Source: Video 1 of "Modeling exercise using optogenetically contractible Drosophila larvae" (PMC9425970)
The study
The authors use light to drive motor neurons in Drosophila larvae, aiming to build a larval model for studying the physiology and gene expression of exercise. Larvae carry the red-light-activated channel CsChrimson in motor neurons (OK6-Gal4 > UAS-CsChrimson) and are fed all-trans retinal, which the channel needs to work.

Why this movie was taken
It is the basic demonstration of the set-up. Whole third-instar larvae are filmed in a single greyscale view; three are visible in the first and last frames. No fluorescent marker is described. A printed label gives the state of the 660 nm LED ("LED OFF" in the frames seen). The paper's acute regimen uses 1 s light and 2 s dark, eight times, then a 30 s break, but it is not stated that this clip follows it. The genotype is taken from the matching figure legend; no control larvae are mentioned for the clip. Frame interval and scale are not given.

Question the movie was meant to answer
Does the larvae's body shape or movement differ between LED off and LED on, and if so, how and in which animals?

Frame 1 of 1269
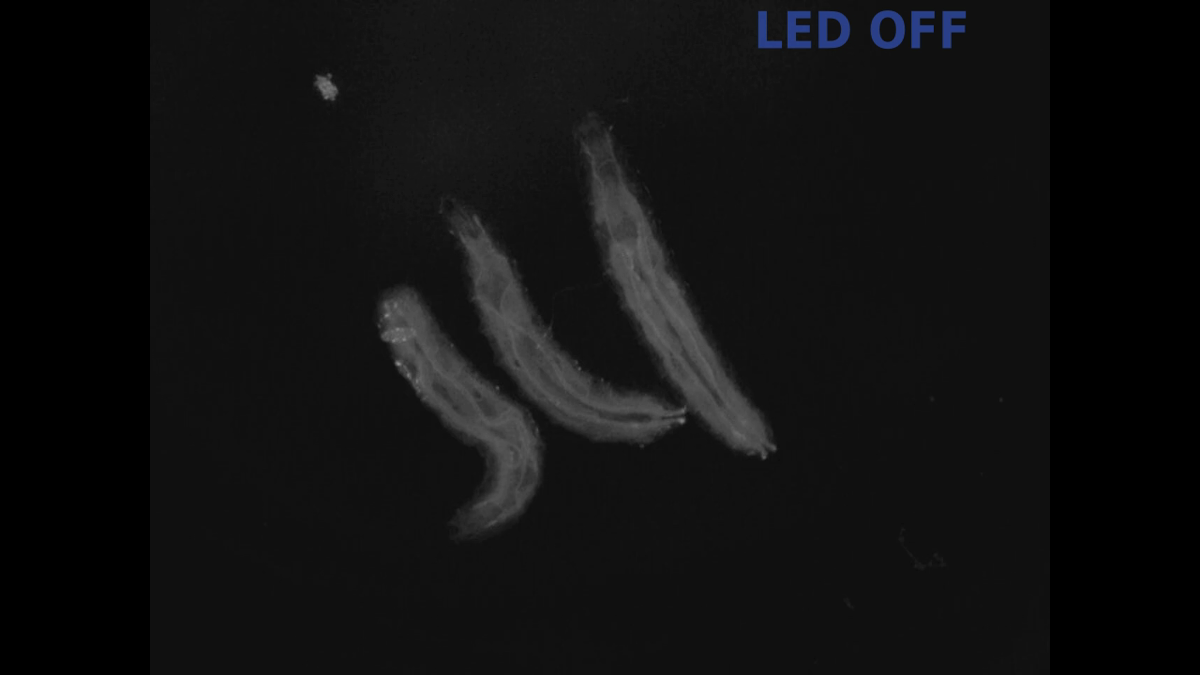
Each larva is a soft, fluid-filled tube whose segmentally repeated body-wall muscles work against internal pressure, so muscle shortening directly changes body length and shape. Motor neurons in the ventral nerve cord drive these muscles with glutamate. In normal forward crawling, as known from other work, central circuits activate them in sequence, sending a contraction wave from tail to head, while left-right asymmetry bends the body. Here OK6-Gal4 puts CsChrimson, a red-light-gated cation channel, in the motor neurons. Light should depolarise many of them together, bypassing that sequence, so the test is whether coordinated movement gives way to a simultaneous contraction.

The LED is off, so the larvae should be under their own neural control. The two larvae with clear tracheal trunks ending at paired posterior spiracles are long and slender, with tapered heads; one is nearly straight and the other curves toward its tail. The third is sharply bent, probably from asymmetric muscle tone. Bright speckles along its flank may be denticle belts, suggesting it is rolled over, whereas the bright oval across its blunt end could be a particle stuck to it; its head-tail orientation is less certain. None looks uniformly shortened, which fits muscles not all contracting at once. One frame gives posture only, so whether they are crawling is still unknown.

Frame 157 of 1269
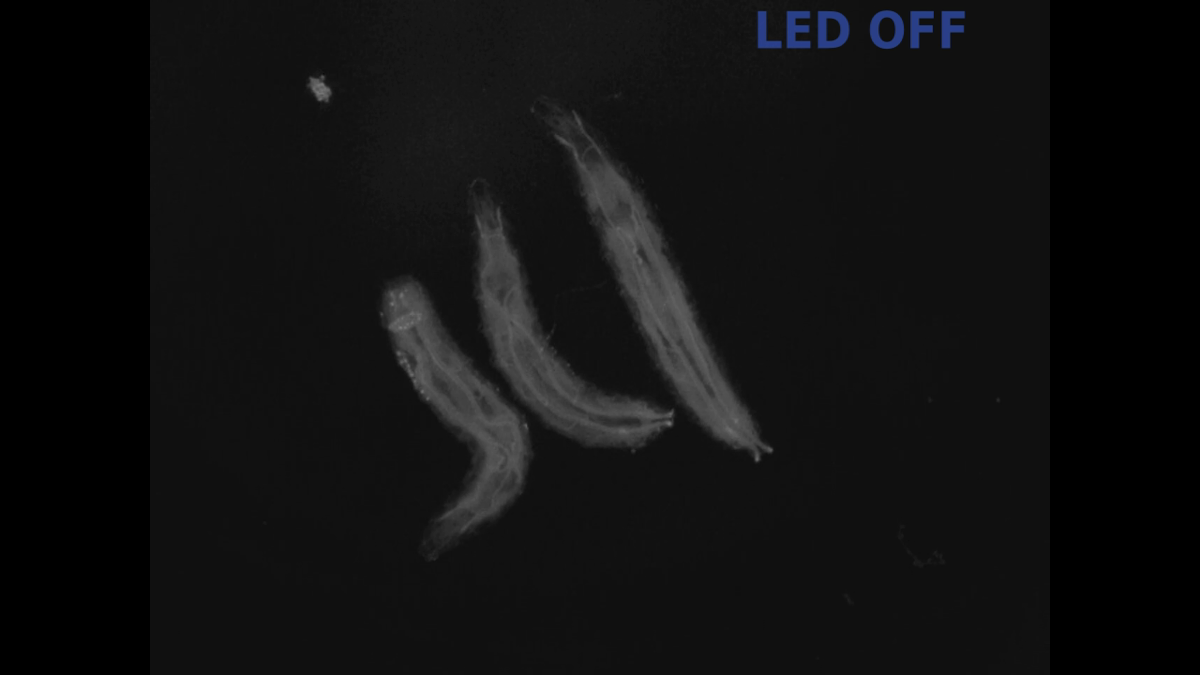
With the LED off, the larvae move their front ends independently while their tails stay almost in place, so their own circuits are driving local, differently timed contractions. This looks more like head sweeping than crawling: no tail-to-head wave is evident and none of the animals makes clear headway.

The right-hand larva swings its head from side to side, shortens the front to a blunt tip, then extends it thin and long. Probably anterior muscles contract more on one side to bend it, while circumferential squeezing and internal pressure push the relaxed head segments out. The middle larva changes more slowly, unbending its front half and extending its head late in the interval.

The bent larva curls its tapered end further into a hook, then swings it back and opens the bend. That mobile, translucent end, flanked by fine tubes as in the other heads, is probably the head; the blunt end carries paired bright dots like the others' posterior spiracles and is probably the tail. This unsynchronised movement is the baseline for comparison with LED on.

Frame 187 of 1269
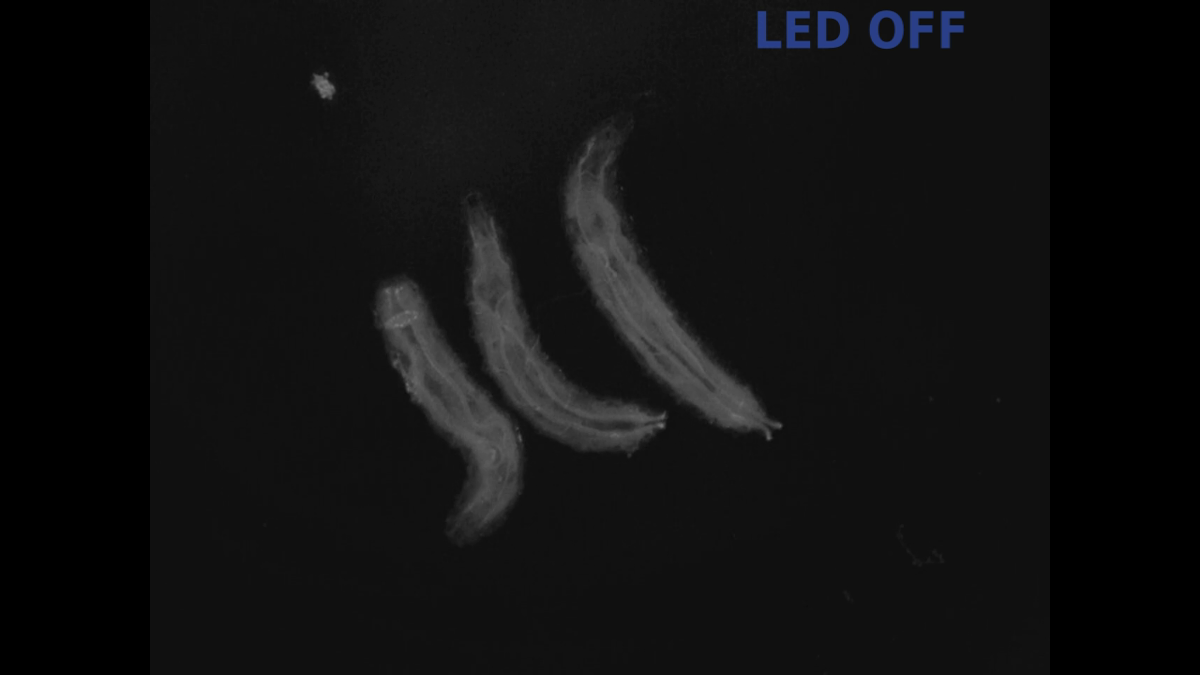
The larvae remain under their own neural control with the LED off, and the right-hand larva now makes a strong turn away from its neighbours. It stays straight and extended for about the first half of the interval. Its head then tips over, and within roughly ten frames the bend spreads back through the front third, leaving a C-shaped body. Its length falls little, so longitudinal muscles on the inner side are probably contracting while the outer side relaxes or stretches. Contraction of both sides together should shorten it instead.

Its tail also swings toward the side the head turned to, as the trunk bows the other way. This suggests weak grip on the surface, perhaps in a fluid film, which could help explain why these movements bring little headway.

The bent larva slowly pulls in its probable head, which becomes blunter. The middle larva barely changes shape and drifts slightly sideways, perhaps passively. Activity is still unsynchronised.

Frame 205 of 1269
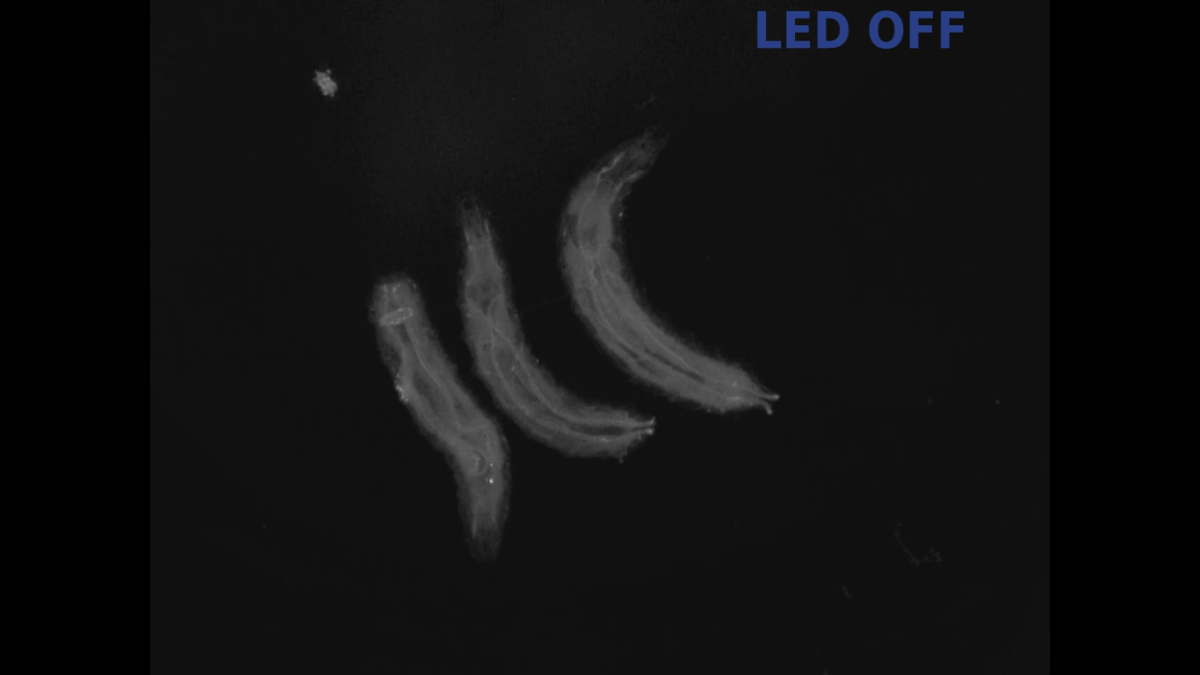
With the LED still off, two larvae carry out opposite movements at the same time, so separate nervous systems are setting the muscle activity rather than a shared light command. The right-hand larva deepens its turn: its head swings further round, and the bend spreads from the front third into the trunk until nearly the whole body forms a C, with most of the change in the first two-thirds of the interval. Its length along the body changes little, so sustained one-sided longitudinal contraction recruiting more posterior segments still fits best.

The bent larva instead opens its bend and re-extends the probable head that it had pulled in, tapering as it lengthens. The inner-side muscles are probably relaxing, letting internal pressure and circumferential tone push the front out.

The middle larva keeps its curve and slips slightly sideways, again probably passively. No tail-to-head wave is evident, so this remains bending without crawling.

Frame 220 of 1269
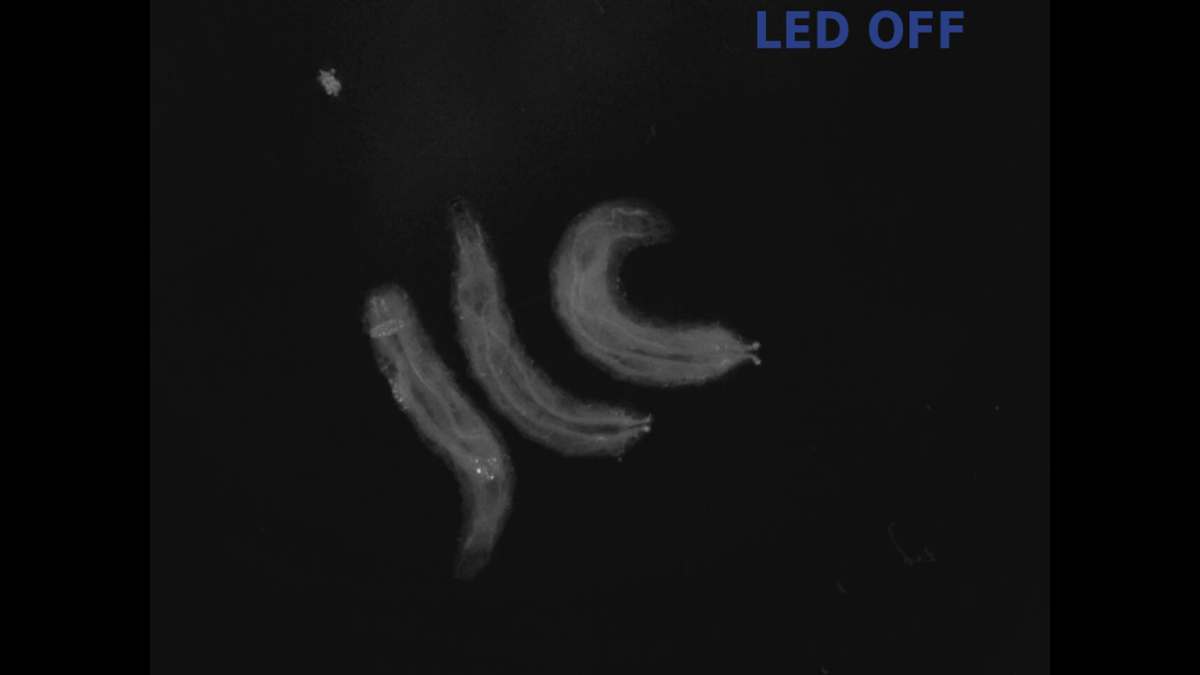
With the LED off, the right-hand larva tightens its turn into a near U while its body becomes modestly shorter and thicker. The head tip folds steadily back toward the tail, and the sharpest bend lies in the front half. The rear half straightens and the tail swings inward, again suggesting weak grip. One-sided contraction still explains the bend, but the shortening suggests that longitudinal muscles on the outer side are now also partly active, with trapped body fluid widening the trunk. Some apparent shortening could come from the head tilting out of the plane.

The bent larva does not shorten with it: its probable head first extends further, then swings sideways so that the bend deepens again. The middle larva mostly holds its curve, with a slight shift of its head.

Shortening in one animal can therefore arise without light. The more telling sign of LED-driven activation would be shortening in all three together, locked to the light.

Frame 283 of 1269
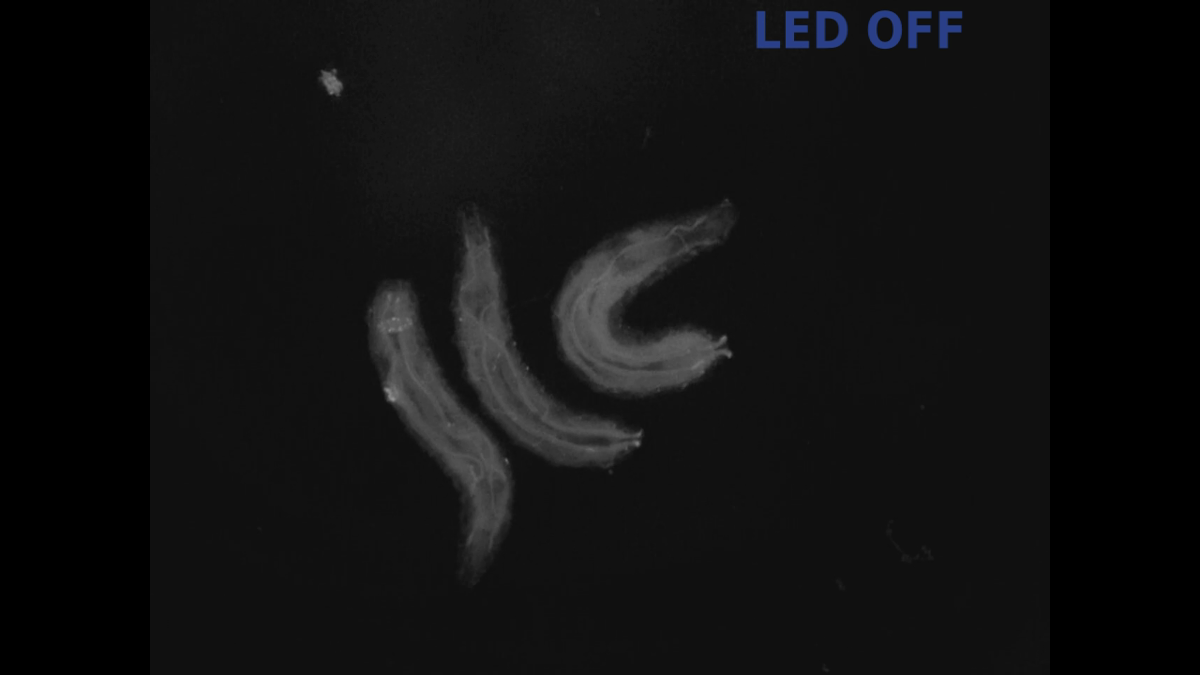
With the LED off, the right-hand larva completes its turn and then reverses it on its own, so its circuits can both build and release a strong one-sided contraction without light. Over about 20 frames it coils into a nearly closed ring, its head almost touching its tail. Over the next 40 the front unbends and extends as a slim, straight head, while the mid-body stays sharply curved. The inner anterior muscles probably relax first, with circumferential squeezing and fluid pressure pushing the head out while mid-body muscles hold the bend.

The bent larva seems to roll slightly about its long axis: bright speckles near its probable head fade and tracheal branches show more clearly there. Fine tubes flank that translucent tip as in the other heads, and paired bright dots at the blunt end resemble posterior spiracles, which supports this orientation. The middle larva mostly holds its curve. Activity remains independent, with no crawling wave evident.

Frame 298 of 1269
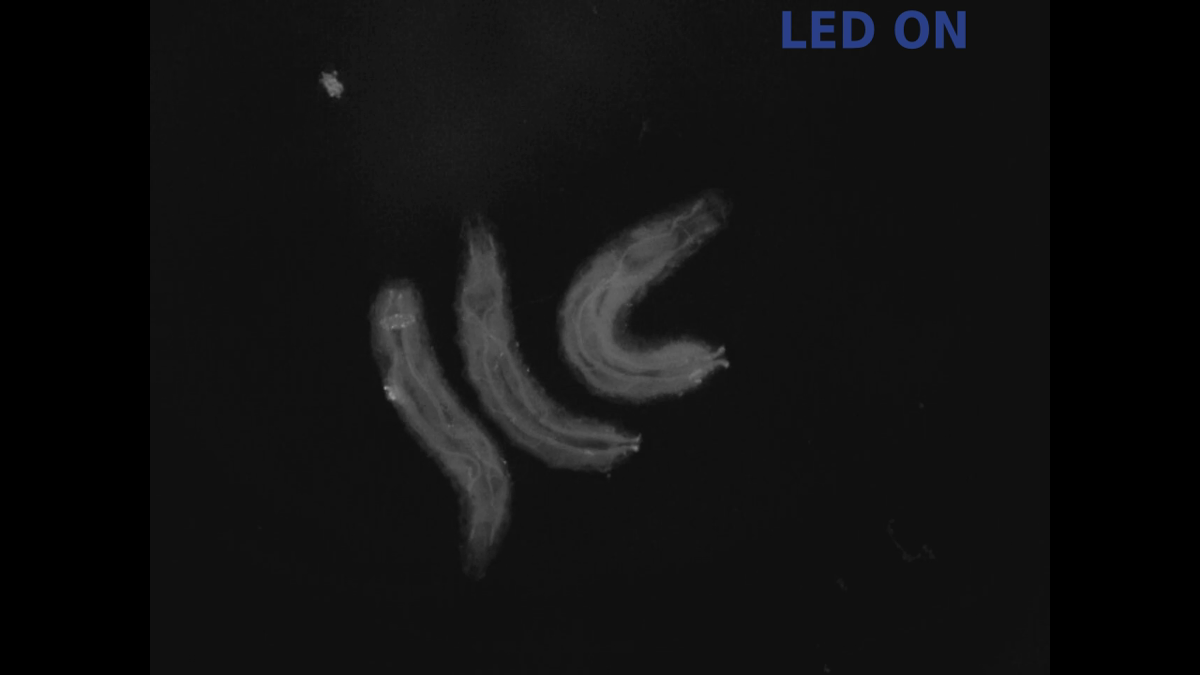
The LED label switches on about six to nine frames before the end of this interval, and in the last few frames all three larvae begin to shorten slightly. This is the first hint of a shared command. Red light should open CsChrimson and let cations into the motor neurons, so that they fire and release glutamate onto many body-wall muscles at once.

The middle larva is the most telling. Having mostly held its curve, it now draws its head back while its tail stays put. The bent larva's probable head also pulls in a little, and the right-hand larva's extending head becomes blunter as its C opens slightly. That opening could mean outer-side muscles are joining in, or simply that its earlier uncoiling is continuing.

The shortening is only about 3 to 5%, no larger than some spontaneous movements, so its agreement across animals matters more than its size. None of them changes length in the first frames labelled ON, so either the response lags or the printed label runs ahead of the LED.

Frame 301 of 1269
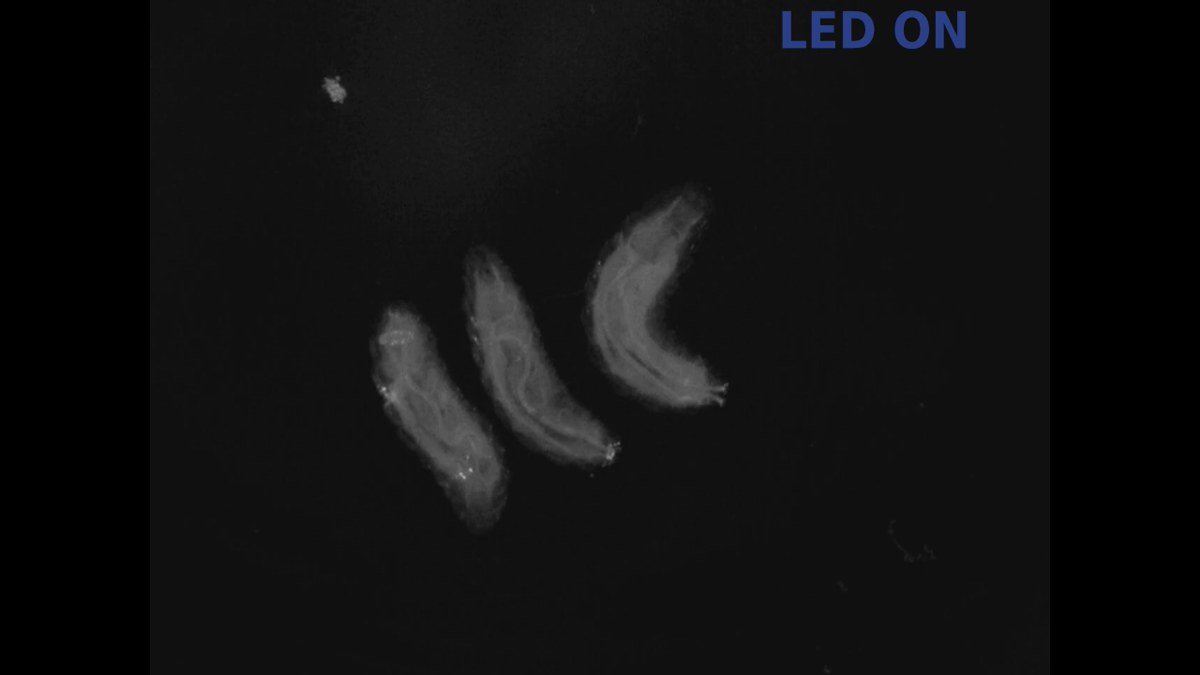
All three larvae now contract along their whole bodies within about three frames, turning the earlier hint into a strong, shared response. Each loses about a fifth of its length in that step, and the trunks thicken by about a tenth. Longitudinal muscles in many segments are probably shortening together, pushing the enclosed body fluid outward. Both ends of the bent and middle larvae draw inward, with no tail-to-head wave, as expected if CsChrimson drives motor neurons past the crawling circuits. A faint glow, probably stray LED light, appears in the background only now, so the label seems to have run several frames ahead and the muscles respond almost at once.

The bent larva straightens and the right-hand larva's C opens while it shortens. This favours both sides contracting over continued uncoiling, in which the head was extending. The middle larva's tracheal trunks become wavier, probably because these tubes buckle when the body wall shortens around them, and its posterior spiracles draw together.

A startle response to light is not excluded without a control. However, in other work red light near this wavelength is described as invisible to the larval visual system (PMC4466337), and such fast, whole-body agreement fits direct motor drive better.

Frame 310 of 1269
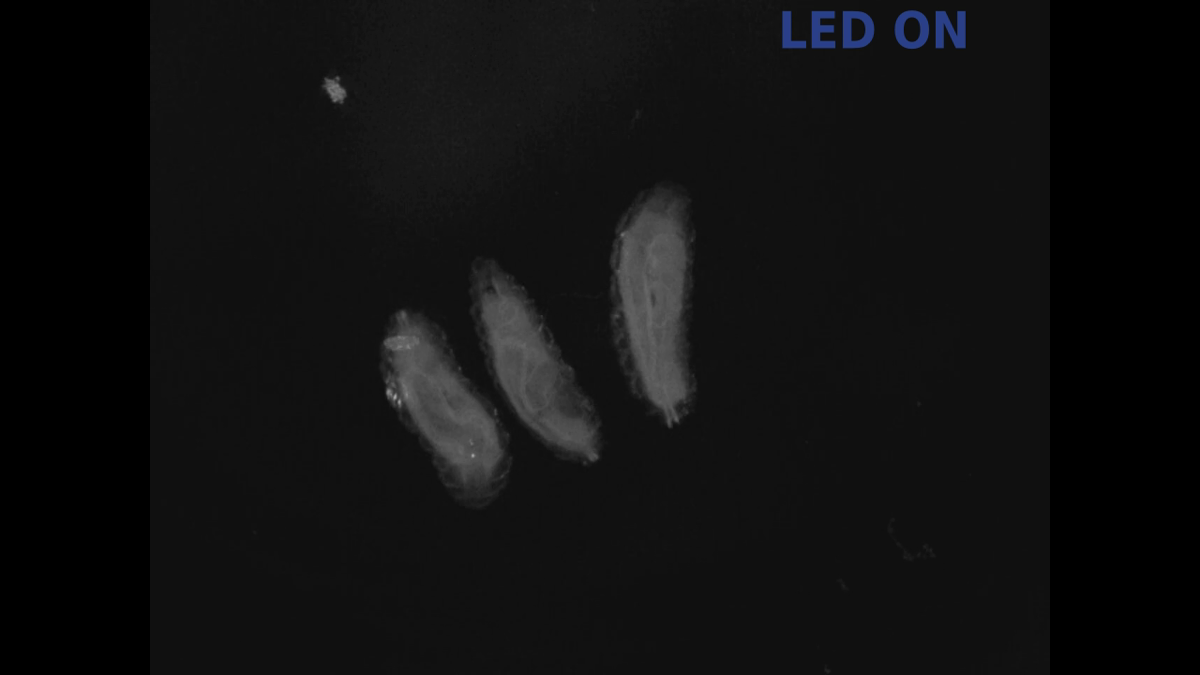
With the LED still on, the contraction deepens and then holds, so the motor drive now looks sustained rather than a brief twitch. All three larvae shorten most in the first few frames. The left-hand and middle animals then nearly plateau, at very roughly a tenth shorter than when the interval began, while the right-hand larva goes on unbending. None relaxes, as expected if open CsChrimson channels keep the motor neurons firing and the muscles near maximum shortening.

The right-hand larva swings from a C to almost straight as head and tail move into line and its body shortens. Longitudinal muscles on both sides are probably pulling together, cancelling its self-generated turn.

The larvae's outlines become scalloped, and crosswise folds appear on the left-hand larva's retracted probable head. The cuticle probably wrinkles because muscles anchored at segment borders shorten faster than the skin can compress. Such folding along the body supports many segments contracting at once, with no crawling wave evident.

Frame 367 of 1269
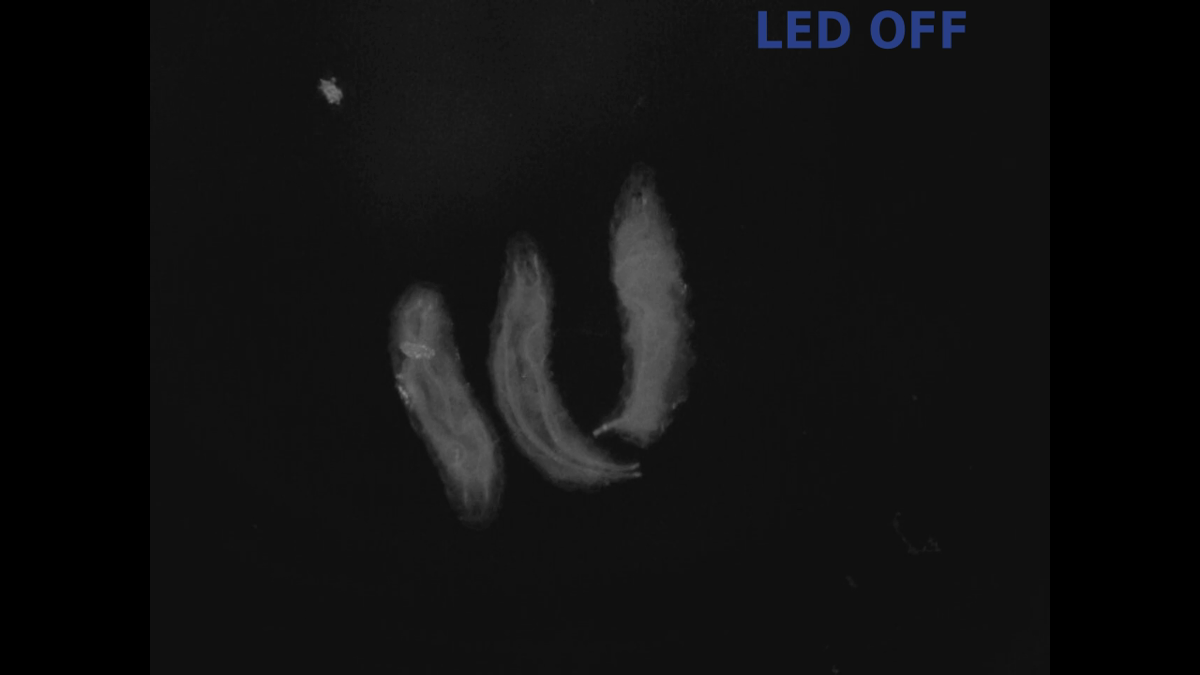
The light-driven contraction gives way to relaxation and self-generated movement, but the larvae do not regain their former length. The label reads OFF from about nine frames into the interval, while all three stay short. The faint background glow, probably stray LED light, persists until about frame 322, and the first lengthening appears within roughly three to nine frames of its fading. The apparent lag after the label is therefore mostly a label error, and release follows the light closely. CsChrimson closing, motor neurons falling silent and muscles relaxing cannot be separated at this time resolution.

Recovery is less synchronous than onset. The left-hand larva begins first but soon stalls. The middle larva lengthens abruptly and slims, its tracheal trunks straightening and its posterior spiracles pushing out, and the right-hand larva lengthens gradually. Probably slackening longitudinal muscles let circumferential tone and body-fluid pressure re-extend the tube. By the end they reach only about 77% (left), 90% (middle) and 82% (right) of their length before the light, suggesting residual muscle tone. The middle larva then bows and the right-hand larva bends its tail sideways, so one-sided muscle control has returned.

In the left-hand larva, paired tubes ending in bright dots now show beyond the bright oval, supporting that end as the tail with its posterior spiracles. This reversal strengthens the link to light, though startle remains possible.

